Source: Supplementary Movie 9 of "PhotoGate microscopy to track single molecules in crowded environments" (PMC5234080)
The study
The authors develop a light-microscopy method for following single fluorescent molecules in living cells where the molecules are densely packed, and compare it with existing single-molecule methods.

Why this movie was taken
It is the comparison experiment with an existing method, sptPALM, in which a small subset of molecules is switched on by light. A living monkey fibroblast-like COS-7 cell transiently expresses the receptor EGFR fused to mEos2, a photoconvertible fluorescent protein. Cells were serum-starved; no added EGF is mentioned for this movie. A 405 nm pulse (200 ms) photoactivates some molecules; these are then imaged with 561 nm light in TIRF, which illuminates the cell close to the coverslip. Single greyscale panel: bright spots report photoactivated mEos2-EGFR. According to the caption, green borders mark photoactivation frames. Window 17.68 × 17.68 µm (about 0.052 µm per pixel in this file). The caption and methods give 10 frames per second, although the main text says 20; no clock is visible in the two frames seen.

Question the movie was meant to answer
After photoactivation, how do individual EGFR spots behave over time, and for how long can each be followed?

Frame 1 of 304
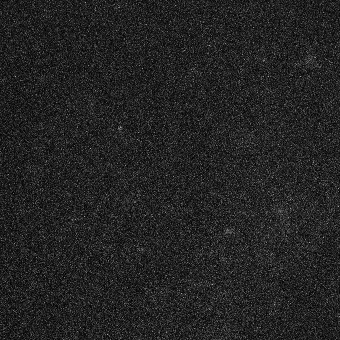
Nearly all the EGFR in this patch of COS-7 membrane is invisible, because its mEos2 tag is still in the unconverted form, which 561 nm light barely excites. The field is close to noise and has no photoactivation border, so darkness here says nothing about how much receptor is present; a transiently transfected cell probably carries a dense population. One compact spot left of centre could be a single receptor whose tag converted spontaneously. The few fainter, blurred patches, mostly toward the right, could be receptor in vesicles slightly above the membrane, or autofluorescence; one frame cannot separate these.

EGFR crosses the plasma membrane once, with a ligand-binding domain outside and a kinase inside. EGF binding favours active dimers, which phosphorylate each other's tails, start signalling and are taken up by endocytosis. In this serum-starved cell, with no EGF mentioned, most receptors should be in a low-activity state. In other unstimulated cells, single EGFR molecules range from fast movement to confinement and immobility [PMC4648588].

The 405 nm pulse should cleave the backbone next to the chromophore in a random few tags, shifting them irreversibly to the form seen here. Each can then report its receptor's motion until the tag bleaches or blinks, or the receptor leaves the TIRF layer, so track length may reflect the dye more than the receptor.

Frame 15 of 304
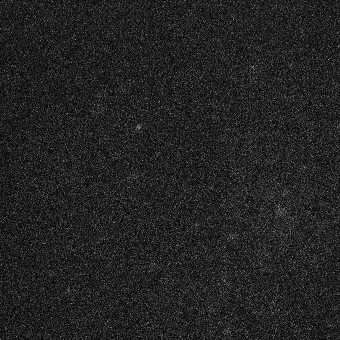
A few receptors are now reporting although no violet pulse has been marked in frames 1–15, so this is background conversion or mEos2 returning from a dark state. One compact EGFR spot left of centre stays in place from frame 6 to now, roughly 0.9 s at 10 frames per second, and is lit in every frame. A freely diffusing receptor (about 0.1 µm²/s in other work) would typically move over half a micrometre in that time, so this one is probably confined, perhaps in a clathrin-coated structure, or is label stuck to the glass. It need not be the spot seen 1 µm away in frame 1, because no continuous track joins them.

On the right, two compact spots visible around frame 8 are gone now: one by frame 13, the other by frame 15. Bleaching or blinking is likeliest; endocytosis would usually be slower. Broader, dim patches persist there, favouring vesicles or autofluorescence over single receptors.

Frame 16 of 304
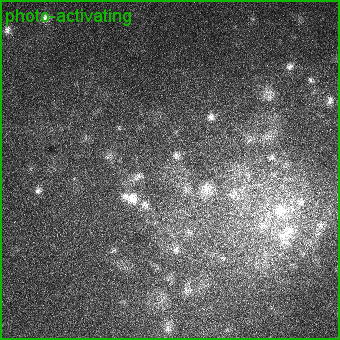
The violet pulse has begun, and a random few mEos2 tags should now be converting, but much of what lights up may not be newly converted receptor. The whole field, including its emptiest corner, rises more than twofold in one frame, as violet light would do by exciting autofluorescence or the unconverted tag. Dozens of spots appear within about 0.1 s, when a freely diffusing EGFR would move only about 0.2 µm, so this is a change in emission, not delivery of receptor.

About half of the spots lie where faint signal was already present in the average of the earlier frames, far more than chance allows, and many are broader than a single in-focus molecule. The brighter cluster left of centre is one of these. They are better explained by pre-existing structures, such as vesicles holding receptor or autofluorescent lysosomes, excited by the violet light. The remaining compact, well-separated spots are candidates for single converted receptors.

The haze toward the lower right is brightest where dim patches persisted before, fitting deeper membrane or vesicles. Only signal outlasting the pulse can be counted as converted EGFR. The earlier stationary spot is no longer distinguishable: dark, or buried by this background.

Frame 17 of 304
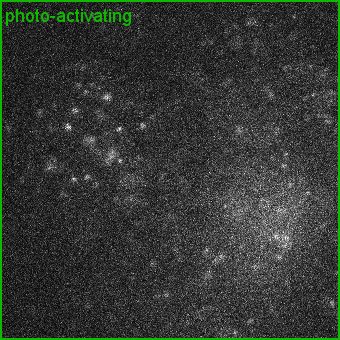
Converted EGFR can now be seen largely without violet glare. The frame is still marked as photoactivation, but the background across the field has fallen most of the way back toward its pre-pulse level, so most of the violet exposure probably fell in the previous frame. With it, most of the first set of spots vanishes, including the cluster left of centre: only about a quarter reappear in place. So much loss in 0.1 s is too fast for ordinary dye loss, and the field is not displaced; it fits emission that lasted only while violet light excited it, such as autofluorescent or receptor-bearing vesicles. Bleaching or blinking of some tags probably adds to it.

About a dozen compact spots, mostly new, now stand out in a patch of membrane roughly 5 µm across on the upper left. Receptors diffusing about 0.2 µm per frame could not have travelled here, so these are probably newly converted tags. The patch may be receptor-rich or closely adhered membrane, or chance. One of the new spots lies about 0.2 µm from the spot that stayed put before the pulse, so that site is probably reporting again.

The lower-right haze has faded sharply, so part of it was violet-excited background; the remainder could be receptor above the TIRF plane.

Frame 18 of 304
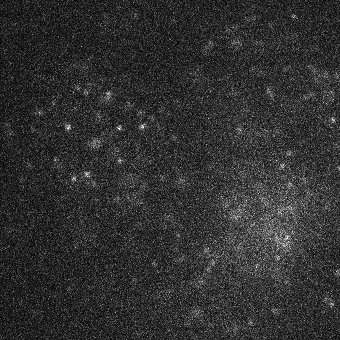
With the violet pulse over, some converted EGFR is holding its place: about half a dozen compact spots in the upper-left patch reappear within roughly 0.15 µm, several with almost no shift. One such step cannot separate confined receptor from slow diffusion, or from label stuck to the glass. Another compact spot there has gone dark, probably by bleaching or blinking, but most survive, so the near-total turnover in the previous interval now looks less like ordinary dye loss.

The broader spots behave differently. One reappears about 0.3 µm away, if it is the same one, and a larger one beside it almost vanishes. I earlier read blurred spots mainly as receptor above the TIRF plane, but single receptors diffusing during the exposure would also smear out like this.

The lower-right haze outlasts the pulse and was largely absent before it, so much of it is probably converted EGFR in deeper membrane or vesicles, rather than autofluorescence excited by violet light.

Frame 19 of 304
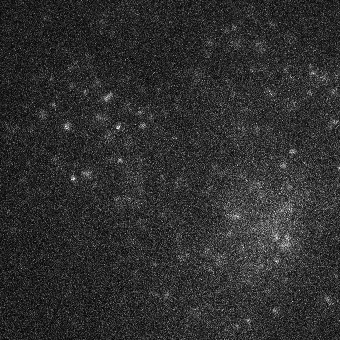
Two kinds of EGFR behaviour now separate more clearly. In the upper-left patch, five or six compact spots shift by less than about 0.1 µm for a second step. A receptor diffusing at 0.1 µm²/s would typically move 0.2 µm, so small steps repeated across the group make chance slow steps less likely and favour receptors held nearly still. Clathrin-coated structures, cortical actin corrals or adhesion to the coverslip could all do this, and label stuck to glass is not excluded.

Other receptors look mobile: a dim spot at the left edge of that patch and one above the haze each reappear about 0.2 µm away, if the links are right. The broad spot within the patch has disappeared, as has a compact one near the top right. Dye loss explains both, though the broad one could also have diffused or left the TIRF layer.

The lower-right haze and its bright group persist, which supports converted EGFR there.

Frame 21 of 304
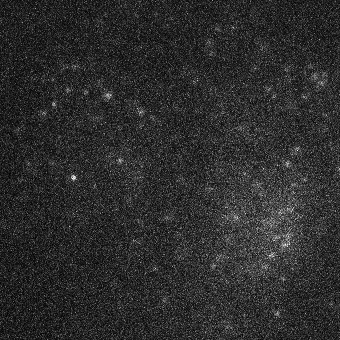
The tags are ending the tracks before the receptors do. In the upper-left patch, the EGFR spot near its centre is among the brightest at frame 20 and absent at frame 21. Two other compact spots and a broader one had already gone by frame 20. Abrupt loss without fading or stepping away is what one mEos2 molecule bleaching or blinking would give, while endocytosis would normally take many seconds.

Several receptors remain nearly fixed, with net shifts of about 0.1 µm or less over 0.2 s, when free diffusion at 0.1 µm²/s would give about 0.28 µm. This strengthens the case for confinement, although the brightest, most compact survivor could still be label on glass.

Above the lower-right haze, two spots each shift about 0.2 µm in the same direction between frames 20 and 21. Stationary spots elsewhere argue against stage drift; two receptors could match by chance, or their membrane may have moved locally. The haze persists.

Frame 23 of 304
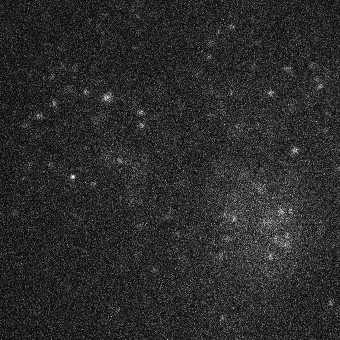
Without a new violet pulse border, the visible EGFR population keeps changing, as some tags go dark while others begin to report. One receptor of the pair above the haze vanishes between frames 22 and 23. Its partner, about 0.8 µm away, stays, so dye loss is likelier than merging. The pair barely moved from 21 to 22, so their earlier parallel shift was probably coincidence. In the upper-left patch, a spot is back at frame 22 about 0.65 µm from a fixed neighbour, at the place where a spot was lit in frames 17–19, within about 0.1 µm. A tag recovering from a dark state on a held receptor explains this best; a second receptor caught at the same site remains possible.

Mobility still differs between receptors. The one at the patch's left edge drifts about 0.3 µm over 0.2 s, as expected for diffusion near 0.1 µm²/s, while several others stay within 0.1 µm. Confined and mobile receptors therefore seem to share this membrane. The haze persists, but brightness changes within its group are too noisy to track.

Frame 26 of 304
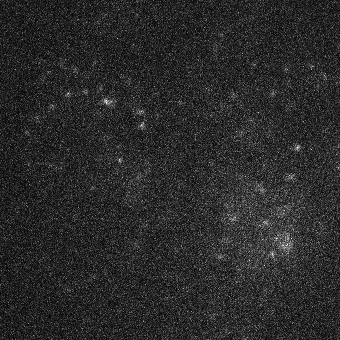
The brightest, most compact EGFR spot in the upper-left area has gone dark without moving: strong through frame 24, dim at 25 and absent at 26. A single mEos2 tag switching off partway through an exposure would look like this. It doesn't settle whether that spot was confined receptor or label on glass.

Elsewhere in this membrane, three compact spots stay within about 0.05 µm for 0.3 s, when diffusion at 0.1 µm²/s would give about 0.35 µm. Less than 1 µm from another fixed spot, a receptor that became distinct at frame 24 moves about 0.3 µm in two frames; the one at the left edge covers about 0.4 µm. Restraint therefore acts on individual receptors or small sites, rather than the whole patch.

Near the haze, a spot appears at frame 25, probably by dark-state recovery or late conversion. The group below it brightens and stays about 1 µm wide, too broad for one in-focus receptor; several tags or a slightly defocused vesicle could explain it.

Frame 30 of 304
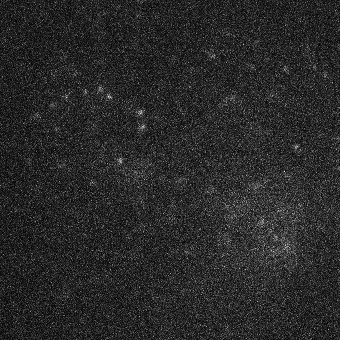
The tracked receptors continue to divide into held and mobile ones, while their tags go dark. In the upper-left patch, a compact EGFR spot at the lower edge has stayed within about 0.1 µm since the pulse ended, lit in every frame for 1.3 s, when free diffusion at 0.1 µm²/s would give about 0.7 µm. The upper of the two fixed spots nearby dims at frame 28 and recovers in place at 29, more like blinking or signal noise than movement out and back.

The brightest spot broadens at frame 27 and resolves at 28 into two about 0.4 µm apart, with one clear by 29. Two receptors moving apart would explain this, but so would unequal blinking of close neighbours; it is not evidence of a dimer dissociating.

Above the haze, the surviving partner of the earlier pair is still lit at frame 30 and has slowed: after drifting about 0.6 µm by frame 21, it stays within about 0.2 µm from 23. That could be capture, or slow steps by chance. The 1 µm group in the haze dims sharply at 27 while the haze persists. This weakens my vesicle reading, since many tags would rarely darken together; a few defocused tags switching off is likelier.

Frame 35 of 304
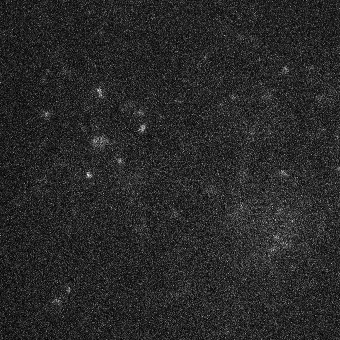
Two EGFR spots at the top of the upper-left patch close from about 0.6 µm apart to roughly 0.3 µm within 0.1 s, then stay close for 0.4 s, merging into one elongated spot. This could be a receptor encounter, but that spacing is near the resolution limit and far larger than a dimer; sharing one small confining site is equally possible.

Elsewhere, the left-edge receptor moves about 0.5 µm in 0.5 s, and one that brightens below the patch moves a similar distance in 0.3 s, plausible for diffusion near 0.1 µm²/s. The fixed lower-edge spot has now been lit in every frame since 17, 1.8 s almost without moving. The lower of two fixed neighbours dims at frames 32–33 and recovers in place at 34, strengthening the case for blinking.

Two receptors also emerge far below the patch, probably by late conversion or dark-state recovery. A 1 µm-wide blur brightens abruptly inside it at 35; a vesicle or defocused tags are candidates, but free diffusion in 0.1 s would hardly smear one receptor that far.

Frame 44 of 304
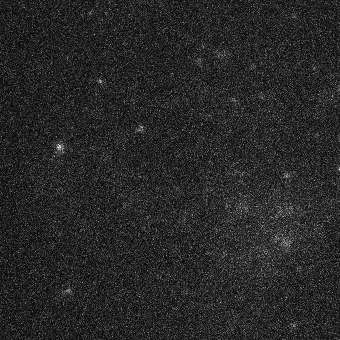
The visible EGFR population in the upper-left patch drops from about seven spots to three, with no new violet pulse border, as expected when converted tags switch off faster than others replace them.

Held and mobile receptors end the same way, by going dark. The lower-edge receptor stays within about 0.1 µm to the end and is lost after frame 42, having been lit in every frame since 17. That is 2.5 s, when free diffusion at 0.1 µm²/s would give about 1 µm, so it was probably trapped, though label on glass would look the same. About 2 µm away, the receptor below the patch that was already moving shifts another 0.4 µm between frames 37 and 41, and is gone at 42. A bright one that appears by 37 stays within 0.1 µm until 41, then moves about 0.45 µm by 44. Release from brief trapping would look like this, perhaps from an actin corral, but slow steps by chance remain possible. Others stay held throughout, including one far below the patch.

The closely spaced pair becomes one dimmer spot at 39, probably because one tag went dark, so it shows no lasting association. The wide blur drifts about 0.6 µm, then disappears between 43 and 44. That abrupt loss weakens a multi-tag vesicle reading and favours one or a few defocused tags.

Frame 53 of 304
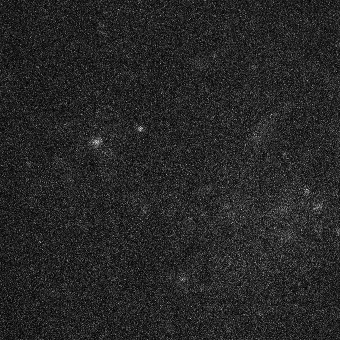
The set of reporting tags keeps turning over, and that could be mistaken for movement. The bright EGFR at the left of the upper-left patch is gone by frame 53, and another shines about 1.7 µm away. Both were visible together at frames 51 and 52, so they are separate receptors. The second emerged faintly at 50 by late conversion or dark-state recovery, and has stayed within about 0.15 µm.

Before going dark, the left receptor drifted about 0.3 µm by frame 49, then partly returned. After its earlier 0.4 µm move, this could be recapture in another small corral, or simply slow diffusion.

Holding is clearer for its right-hand neighbour, lit in every frame since 22: it shifted only about 0.2 µm in 3.1 s, when free diffusion at 0.1 µm²/s would give about 1.1 µm. It dims at 51 and recovers in place, like a blink or noise. It is also the site that reported before the pulse. The far-lower receptor stays within about 0.1 µm for 2 s and vanishes after 52.

The group in the haze fades over frames 50–53, consistent with several tags switching off, though loss of focus is possible.

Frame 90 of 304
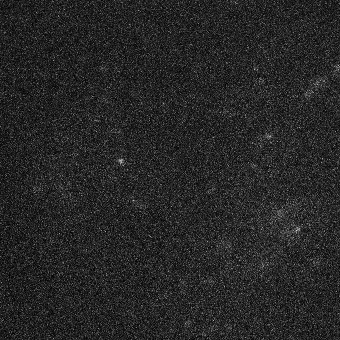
At least two EGFR sites now hold for longer than the usual dye lifetime. At the right of the upper-left patch, a compact spot seen at frame 53 is dim at 59, bright at 65, missing at 71 and back at 78, always within about 0.2 µm. Free diffusion at 0.1 µm²/s would give about 1 µm over those 2.5 s. A trapped receptor with a blinking tag is likeliest, but different receptors visiting one site, or label on glass, would look the same. In a close relative, mEos3.2, single immobile molecules blink over seconds [PMC7536177]. Beside the haze, another spot keeps its place within about 0.25 µm from frame 48 and is gone after 73 (2.5 s). Its neighbour moves about 0.6 µm in 0.6 s, if the link is right, as expected for a mobile receptor.

The bright spot in the patch at frame 90 is nearly 2 µm from the site lit at 78, so it is another receptor. It lies within about 0.1 µm of the lower-edge site that held a receptor until frame 42, so that place is reporting again after nearly 5 s dark. At the upper right, a spot present from 78 becomes part of a streak about 1 µm long, suggesting neighbouring receptors or a membrane fold. The haze persists, so wholesale loss of focus is now a less likely cause of its group's earlier fading.

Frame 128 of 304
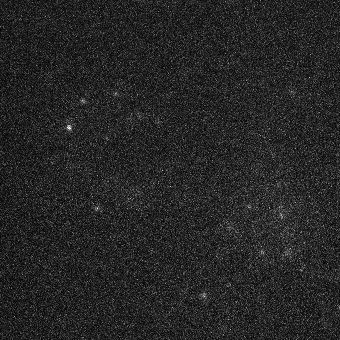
Three EGFR sites now recur or hold beyond the roughly one-second life of most clear spots here. The patch site lit at frame 90, which is also the old lower-edge site, is dark at 96 and 103, back within about 0.15 µm at 109, broadened at 115 and gone by 122; free diffusion at 0.1 µm²/s would give about 1 µm over that span. A bright spot farther up the patch at 100–103 is dark, then lit again in place in every frame from 123 to 128, within about 0.1 µm; a spot was also lit there in frames 17–20. A blinking tag on trapped receptor, successive visitors or label on glass would each fit. Far below, a receptor stays within about 0.1 µm from 115 to 128.

The haze group lights repeatedly near one place in changing shapes, favouring several tags in turn in receptor-rich membrane. The upper-right streak is gone by 96, weakening the membrane-fold reading.

More spots appear in the upper-left patch by 128 without any new violet pulse, so dark-state recovery or slow conversion under the imaging light must supply them.

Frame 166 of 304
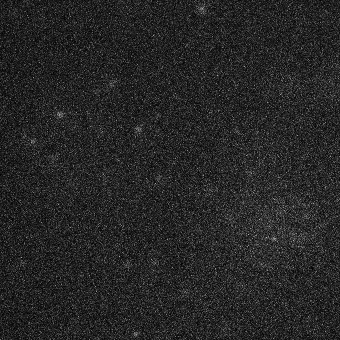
Held EGFR and locally roaming EGFR can now be told apart over seconds. On the right of the upper-left patch, a compact spot stays within about 0.1 µm from frames 147 to 166 (1.9 s), dark only around 149–150, when free diffusion at 0.1 µm²/s would give about 0.9 µm. It was also lit at 133–137, about 0.2 µm away, at the place that held a receptor up to frame 80. Its left neighbour shifts only about 0.2 µm over 1.8 s before going dark after 165; this is the lower-edge site, lit for a third period.

At the top edge, one spot wanders back and forth within about 0.6 µm from 134 to 166 while the fixed site hardly moves. That argues against stage drift and label on glass, and favours a receptor roaming inside a membrane compartment, perhaps an actin corral, though successive receptors could be mistaken for one.

In the haze, broad spots at 134 are mostly gone at 141, and differently placed, compact ones appear by 147. This fits tags reporting in turn, some from membrane near the coverslip. The far-lower receptor, held since 115, goes dark after 134.

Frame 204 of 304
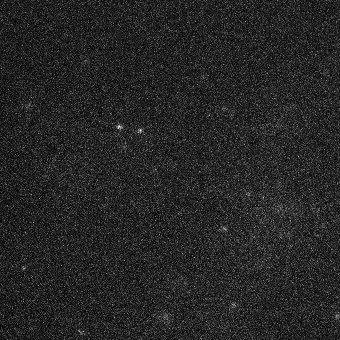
Two neighbouring EGFR sites now blink in turn, which could pass for one receptor hopping. At the right of the upper-left patch, the site held since frame 147 is lit through 172, dark at 179, 185 and 191, and back within about 0.15 µm at 198 and 204. A second site about 1 µm to its left is lit at 179 and 185, dark at 191 and 198, and lit again at 204; it is where the patch's central spot shone until frame 20. Both shine together at 204, so they are separate sites. Free diffusion at 0.1 µm²/s would give about 1.5 µm over the first site's 5.7 s. Blinking tags on long-trapped receptors, perhaps in clathrin-coated structures, or successive visitors could do this; label on glass is hard to exclude.

The receptor roaming at the top edge drifts farther, reaching about 0.7 µm from its place at 134 by frame 179, and is gone by 185, probably by dye loss. That loosens the case for a fixed half-micrometre compartment. Another, at the patch's left, shifts nearly 0.5 µm by 172, then keeps wandering within about 0.45 µm until 185, so it is slow or loosely confined rather than captured. A neighbour about 1.5 µm away stays within about 0.15 µm over the same frames.

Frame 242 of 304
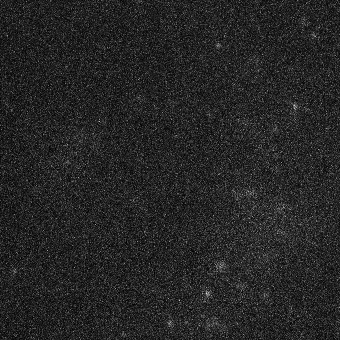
The long-held EGFR sites in the upper-left patch stop reporting while a new row of receptors lights up beside and below the haze. This is turnover of tags, since the two places are many micrometres apart. The patch's right site is dark from frame 210 onward; the left is last seen there. At 211 a spot appears about 0.7 µm from the left site, then stays within about 0.1 µm beyond 217. A freely diffusing receptor would rarely cover that distance in 0.1 s, so another tag switching on is likelier than release.

In the new row, the lowest receptor stays within about 0.1 µm from 217 to 242 (2.5 s), lit each time sampled, when free diffusion at 0.1 µm²/s would give about 1 µm. A second site holds within about 0.25 µm from 210. A third spot nears it, from about 0.8 µm at 223 to 0.4 µm at 236, before a single broad spot remains at 242. Capture at one site, an encounter or dye loss would each fit. Another spot shifts about 0.4 µm from 223 to 229, so drift is unlikely. Label on glass cannot be excluded for the lowest spot.

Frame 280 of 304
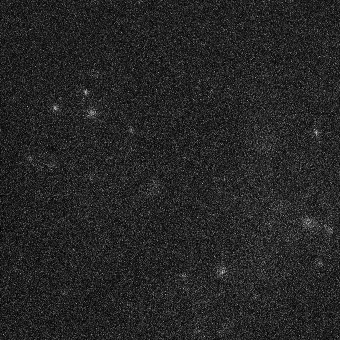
Held and mobile EGFR now behave distinctly about 10 µm apart. The long-recurring site to the right of the upper-left patch, dark since frame 210, reports again: a compact spot there stays within about 0.1 µm from frames 248 to 267 (1.9 s), then eases to roughly 0.3 µm away by 280. Free diffusion at 0.1 µm²/s would give about 1.1 µm over those 3.2 s, so this is probably trapped receptor in a slightly yielding or drifting site, and less likely label on glass. At the far right, another moves about 1 µm between frames 261 and 280, as free diffusion predicts, while one about 3 µm below it stays within 0.1 µm in every frame from 255 to 274, then goes dark.

The row below the haze mostly stops reporting by 261. Its upper site is dark at 255, lit at 267, dark at 274 and back within about 0.15 µm at 280; a blinking tag or successive visitors would fit. A spot 0.7 µm away at 261 may be the same receptor escaping briefly, or another.

Three bright spots appear in the patch by 280 with no second violet pulse, so by dark-state recovery or late conversion. One lies within about 0.05 µm of a spot held from frames 17 to 31, so the stage has hardly moved and that place has been used or occupied again.

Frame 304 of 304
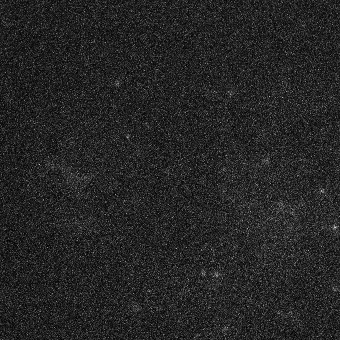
The same split between mobile and held EGFR lasts to the end. Far below the upper-left patch, a receptor wanders about 0.9 µm between frames 288 and 303, in line with the 0.8 µm expected for diffusion at 0.1 µm²/s. A faint spot about 0.5 µm farther on at 304 may be the same receptor. Its mostly one-way path needs no active transport. Meanwhile, a receptor in the haze stays within about 0.1 µm from 288 to 300, then is gone at 304. Losing a held spot this way suggests its tag went dark.

The patch's three bright receptors also stop reporting by 288. To their right, the long-recurring site gains a neighbour about 0.5 µm away at 288, at the second site that blinked in turn with it around frames 179–210. The first site is dark at 289–290, then weakly lit again 0.15 µm farther on and still there at 304, having crept about 0.5 µm since 248. Other spots recur without such a shift, so this is not stage drift; a slowly moving trap, or successive receptors at nearby places, would fit.

Over the whole movie, clear spots last about a second, roughly half of them longer, and a few two to three seconds without a break. Loss is usually abrupt, whether the receptor is held or moving. Track length therefore reflects mEos2 photophysics more than receptor lifetime at the membrane, and recurrence cannot prove that one receptor stayed.

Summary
EGFR sits in the COS-7 membrane, where it can diffuse, collide and be captured by cortical or endocytic structures, but it is visible only once its mEos2 tag has converted. At the start most receptors are therefore dark, apart from a few spontaneous or recovering tags. A single 405 nm pulse is marked at 1.5–1.6 s (frames 16–17). Much of what lights up in frame 16 is probably violet-excited emission from structures already faintly present, because only about a quarter of those spots survive into frame 17. From frame 17 a set of converted receptors stands out; spots per frame then fall from about 70 to about 20 within 6 s and stay near that to the end. No second pulse occurs, so late conversion or dark-state recovery must keep supplying new ones until 30.3 s.

Among the visible receptors, some move about as expected for 0.1 µm²/s (a value from other work), while others stay within about 0.1 µm for seconds. A haze at lower right, probably partly converted receptor in deeper membrane, decays with a time constant near 1.3 s to a level slightly above that before the pulse. No endocytosis or dimerisation was demonstrated.

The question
The movie answers this well enough for the dye, and only partly for the receptor. After activation, EGFR spots either drift, roam locally or hold nearly still, then usually vanish abruptly. Clear spots outside the haze, seen in at least three frames, last about 1 s (median; gaps of one or two frames bridged). Roughly half last under a second and about a fifth reach 2 s. Counting fainter flickers too, the median is about 0.5 s. The longest unbroken examples are held receptors: the lower-edge one at frames 17–42 (2.5 s), one at the far right at 249–277 (2.8 s), and the site at the right of the patch from 22 to beyond 53 (over 3 s). Recurrence after darkness cannot be counted as one track. Abrupt loss in place points to mEos2 bleaching or blinking as the usual limit, so receptor residence time remains unknown. A 200 ms pulse marked on two frames fits 10 frames per second; at 20, these times would halve.

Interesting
First, held and mobile receptors coexist less than 1 µm apart (frames 19–30), suggesting capture at small sites. Among 72 well-followed tracks, apparent diffusion runs from near zero to about 0.1 µm²/s, with a median near 0.03. I am confident of the difference, but not of its cause. In other unstimulated cells single EGFR molecules also switch between free, confined and immobile states [PMC4648588]. Co-imaging clathrin or AP2, disrupting actin and comparing fixed cells would separate trapping from label on glass.

Second, the same places light up again far more often than chance. Pairs of tracks at least 1 s apart in time fall within 0.16 µm of each other about 45 times, against about 6 expected if positions are scattered by up to 1 µm. The site at the right of the upper-left patch reports before the pulse and repeatedly until frame 304. Others return after many seconds: the lower-edge site (frames 17–42, 89–116, 144–165), and spots at frames 128 and 280 that match ones at 17–20 and 17–31. A blinking tag on a long-trapped receptor, a durable docking site visited in turn, or fixed label could each do this. Confidence in recurrence is high, in its cause low. Two differently coloured EGFR populations and untransfected controls would help.

Third, the most persistent site is not quite fixed: it creeps about 0.5 µm between frames 248 and 304, while another site keeps its position within 0.05 µm from frame 17 to frame 280. This argues against label on glass for that site and suggests a slowly moving trap, or successive captures at neighbouring places. Confidence is moderate. Longer-lived dyes and a marker for coated pits would test it.

